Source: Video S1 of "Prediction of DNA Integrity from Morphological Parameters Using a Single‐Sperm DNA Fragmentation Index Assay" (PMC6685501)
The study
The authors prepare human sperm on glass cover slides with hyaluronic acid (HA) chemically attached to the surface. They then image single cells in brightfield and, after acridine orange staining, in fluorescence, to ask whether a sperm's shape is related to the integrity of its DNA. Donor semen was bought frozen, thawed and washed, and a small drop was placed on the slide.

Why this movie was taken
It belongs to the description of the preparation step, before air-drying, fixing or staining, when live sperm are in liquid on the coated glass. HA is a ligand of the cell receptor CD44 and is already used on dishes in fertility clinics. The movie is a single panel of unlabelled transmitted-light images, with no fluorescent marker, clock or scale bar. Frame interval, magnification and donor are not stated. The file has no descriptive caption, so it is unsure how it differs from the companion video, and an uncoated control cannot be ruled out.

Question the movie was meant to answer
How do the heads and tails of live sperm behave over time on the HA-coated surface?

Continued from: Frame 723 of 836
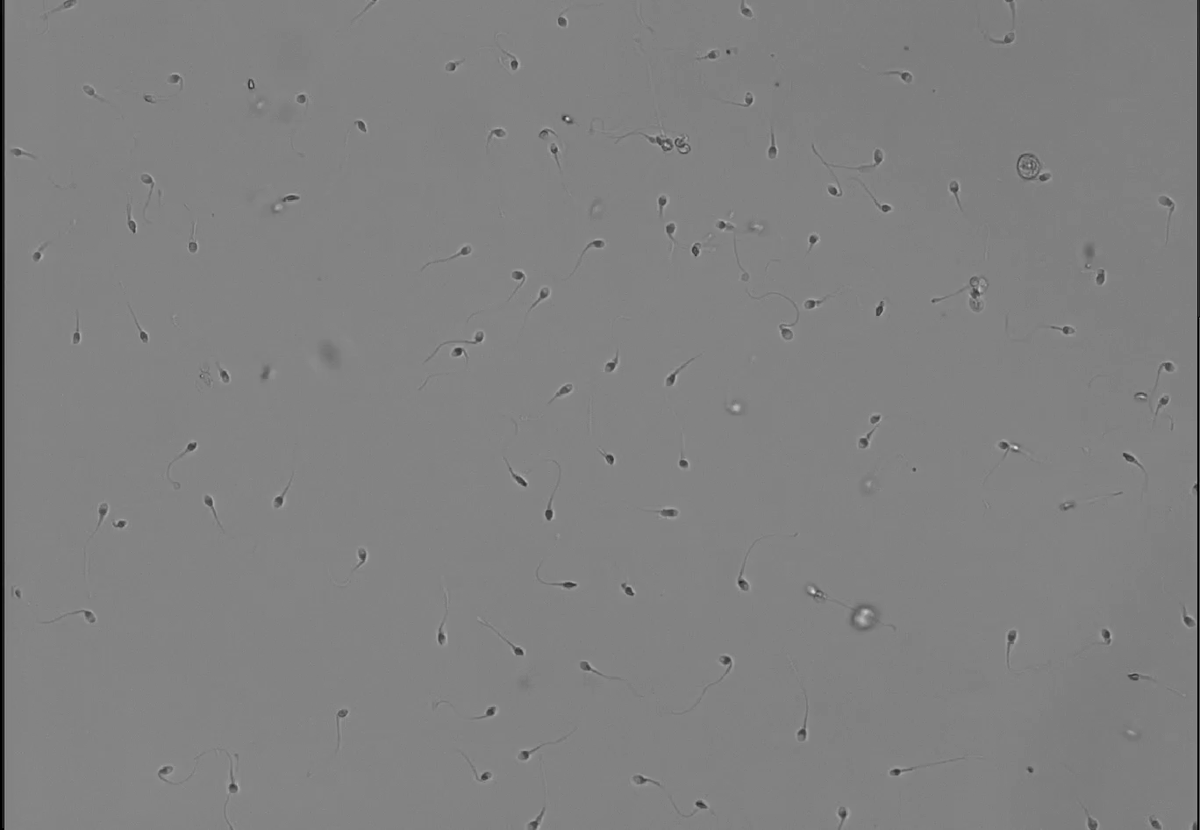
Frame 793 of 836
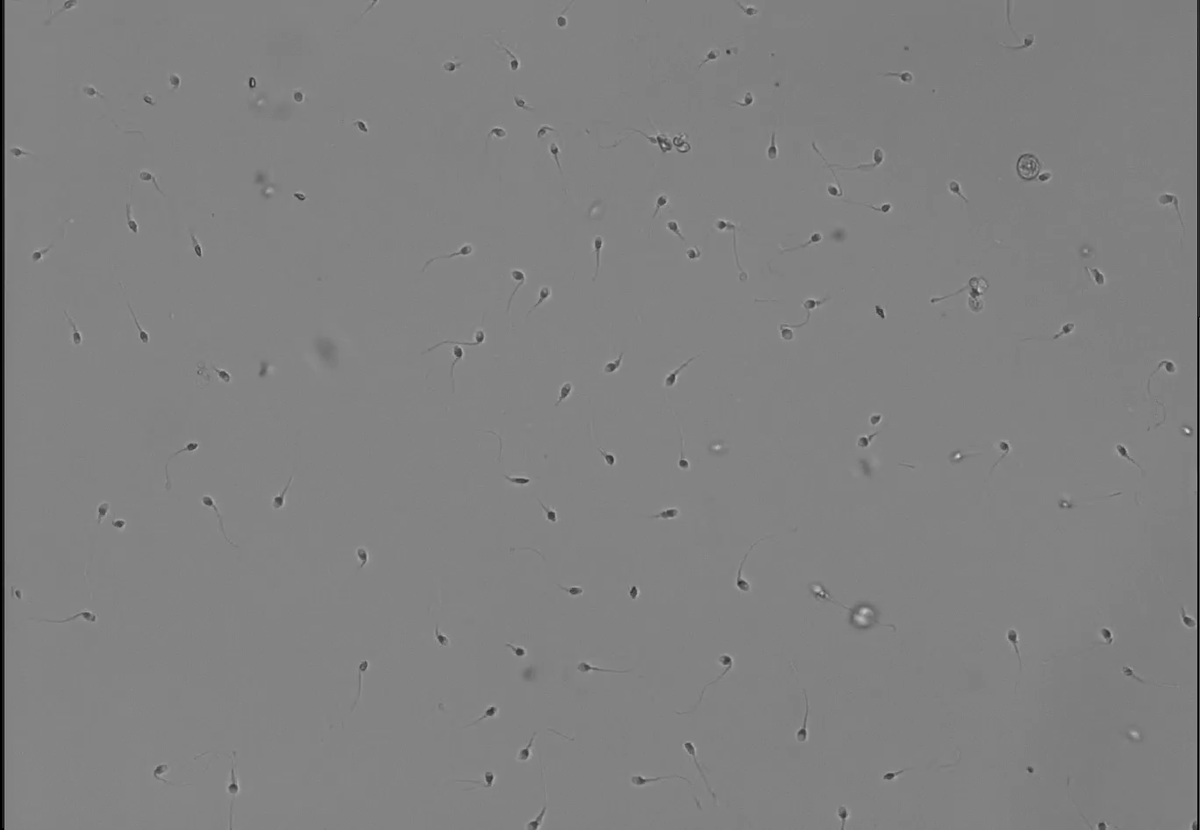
The bright-headed sperm is not captured by the held cell it met. It slips along that cell and, over the whole interval, travels about five head lengths with its tail trailing, while the held head stays put. Contact with a bound neighbour and the surface around it was thus not enough to stop it.

The sperm that came loose at the lower left edge of the central group now swims steadily away, gaining nearly five head lengths with its tail behind it. Its release is therefore real, and its motor was working throughout. A second sperm in the lower part of the field moves about as far in a similar direction, while at the right edge two others go past another held cell; the leading one leaves the field and the main traveller reaches the edge. Between them stays the sperm that stopped earlier, now turning around one place. The cell from the overlapping pair gains about seven head lengths, passing a held sperm while defocused, so it is probably swimming at another height and would not test the surface.

Most heads still hold. The cell right of the U-tailed sperm keeps turning on its spot, and the first tail-held head swings between pale and dark blurs around its fixed tip. Retention therefore differs between cells and can change within one cell; its chemistry is still undetermined.

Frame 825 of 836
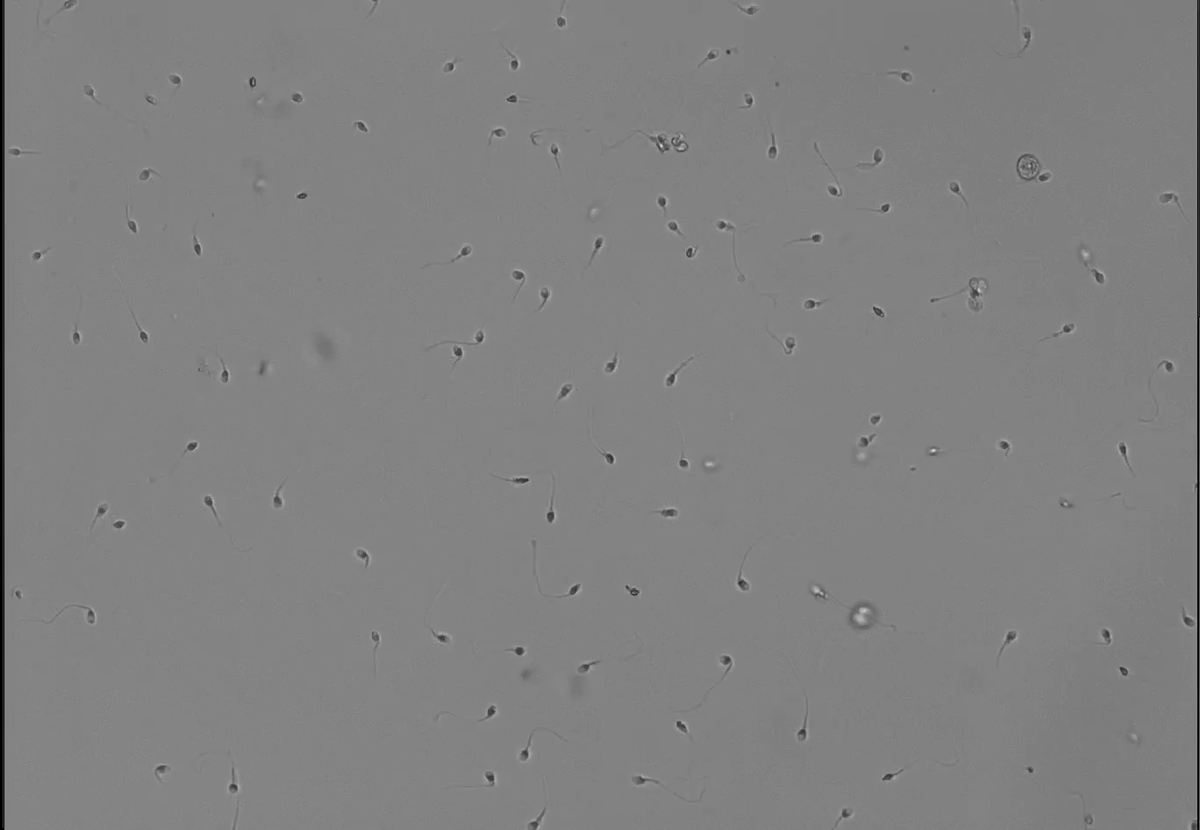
Held and swimming sperm coexist to near the end of the movie: most still drive their flagella against held heads, while a few swim on uncaptured. The bright-headed sperm leaves the held cell behind and gains about two head lengths, its tail trailing toward that cell, so their contact had no lasting hold. The released sperm from the edge of the central group swims nearly three head lengths farther and another in the lower part of the field about two, both tail-last, while the main traveller leaves at the right edge. The sperm that stopped on the right side stays where it is.

The U-tailed sperm's head shifts about one head length as its flagellum swings from an arch on one side to an open curve on the other, then stays put, again fitting a working axoneme on slack contact. Its neighbour keeps turning on the spot. The first tail-held head swings from a dark to a bright blur around its fixed tip.

Retention thus outlasts prolonged beating in most cells, but tail-held sperm and the missing uncoated control leave HA-specific binding unproven. Holding alone also says nothing about DNA integrity.

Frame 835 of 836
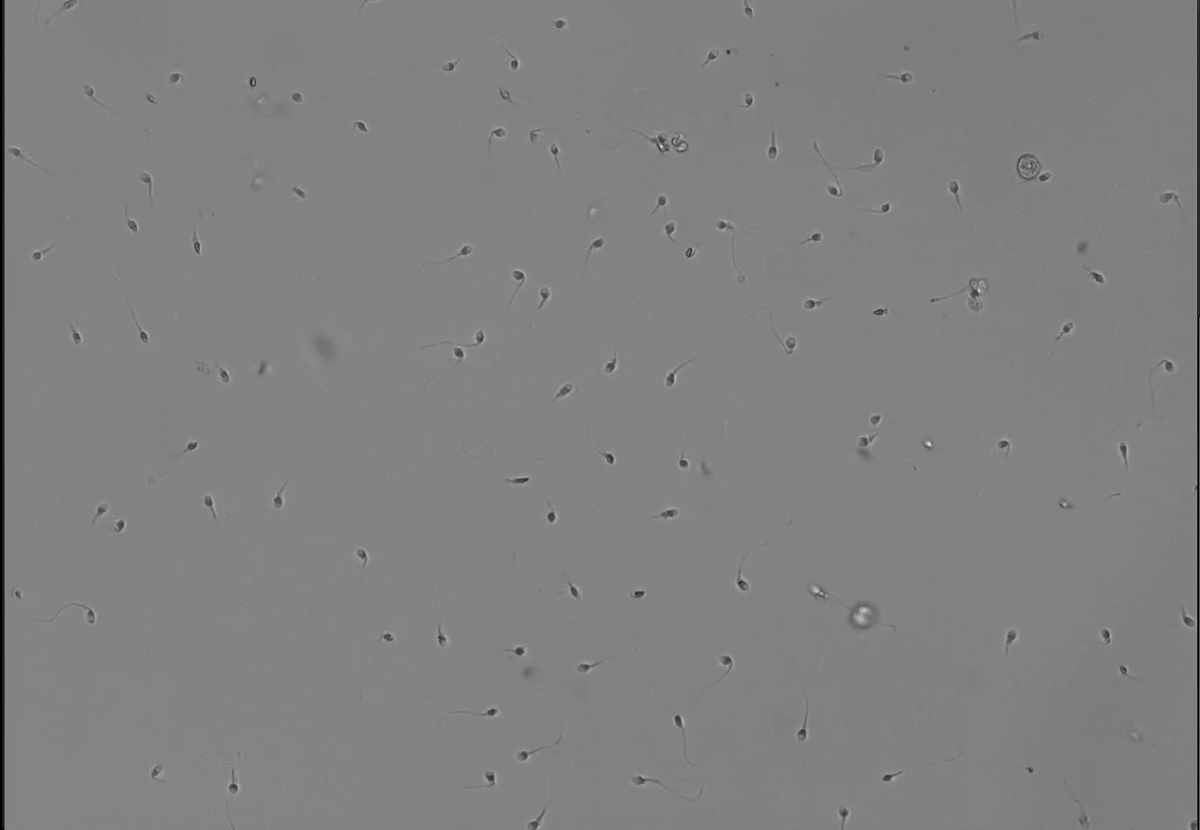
Most sperm end the movie as they began, with heads retained and flagella still working, so prolonged beating has neither exhausted these cells nor freed many of them. In the low central group, one sperm turns between oblique and nearly horizontal around almost the same place, while another trades a long, hooked tail for a steep one as its head rotates. Rapid, reversible turns like these fit dynein-driven bending on flexible contacts.

The free cells roll as they go. Left of the upper clump, the sperm that earlier swam past the clump fades and then reappears tilted, nearly a head length farther along its path, so it is a passing swimmer and not a tethered one. Farther down, the sperm released from the edge of the central group turns sideways and moves about one head length, with no sign of being held again yet. The interval is too short to show more travel.

The surface thus restrains many sperm without stopping their beat, but the movie alone cannot attribute this to HA.

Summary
Thawed human sperm lie at a glass surface that holds most of them while their flagella, bent by dynein motors, keep working. No clock is given, so times are frame numbers, and each picture is repeated for about four frames, so single beats are not resolved. Of about a hundred heads at the start, 94 could be followed to the end, and 84 of these stayed within about one head length (a few are debris or other cells). Where the tail base could be read, most tails changed direction, while about one in ten stayed rigid and may be immotile, such as a kinked-tail sperm left of the round cell. Some cells pivot on the spot (1–835), which suggests small, flexible contacts. The U-tailed sperm bends its flagellum into a near-ring and an open hook (295–361), a raised arch (603–667) and a long curve (715), with head shifts of about one head length, so its tether is probably slack.

A minority travel tail-last in independent directions, commonly about four head lengths per 60 frames. Defocused bodies drift together roughly ten times more slowly, so swimming, not flow, moves these cells. One passes between two held neighbours (295–361), and another slips along a held cell (723–793). Holding can also change: a sperm at the lower left edge of the central group spins on one spot until about 520, loosens (520–667) and swims away (667–835), while a sperm entering at the right edge near 500 stops at about 603 and stays. Two sperm seem anchored by their tails instead (1–835 and 519–835).

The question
The movie answers this partly. The behaviour is clear: most heads stay at or near one place while many tails bend and swing, as comparing frames 1, 241, 481, 667 and 835 shows. Retention is neither universal, rigid nor permanent, because heads pivot or shift, some sperm swim past held cells (361, 667, 793), one lets go and one is newly arrested.

The cause remains open. Head binding to HA fits, since HA-bound motile sperm are recognised by beating tails without progress (PMC2868308). But tail anchoring (237, 565) and rigid retained cells point to some nonspecific sticking, and mouse sperm also tether by the base of the head, spin and detach on chamber surfaces (PMC4354980). In the companion movie five of seven sperm stay in place and two creep, but its surface is not stated, so it cannot serve as a control. Without an uncoated control or confirmed coating, HA cannot be credited. Beat frequency and swimming speed cannot be given without timing and scale, and the movie does not test DNA integrity.

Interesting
1. Two sperm appear held near the tail end while their heads move through focus (1–835; 519–835). This could reflect nonspecific adhesion or unexpected tail ligands. I am fairly confident of the anchoring but unsure of its cause. Comparing HA-coated, bare and hyaluronidase-treated glass, with soluble HA as competitor, would test it.

2. Most travelling sperm pass held ones without capture (295–361, 723–793), yet one is arrested (603) and one released (520–835). Cells may differ in HA receptors or masking coats, swim slightly above the surface, or hold by a few weak bonds that the beat can break; cleavage of HA by PH-20 is another guess. The events are clear, the explanation is not. Tracking height in 3D, counting captures and releases on HA and bare glass, then staining the same cells for CD44, PH-20 and acrosome status, would separate these.

3. The U-tailed sperm makes large, changing bends (295–361, 603–715). This could be hyperactivation-like, calcium-driven beating, freeze-thaw damage, or mechanical restraint. The bending is clear, but its state is very uncertain. High-speed calcium imaging of fresh and thawed sperm, with CatSper inhibition and with tethered and free cells compared, would help.

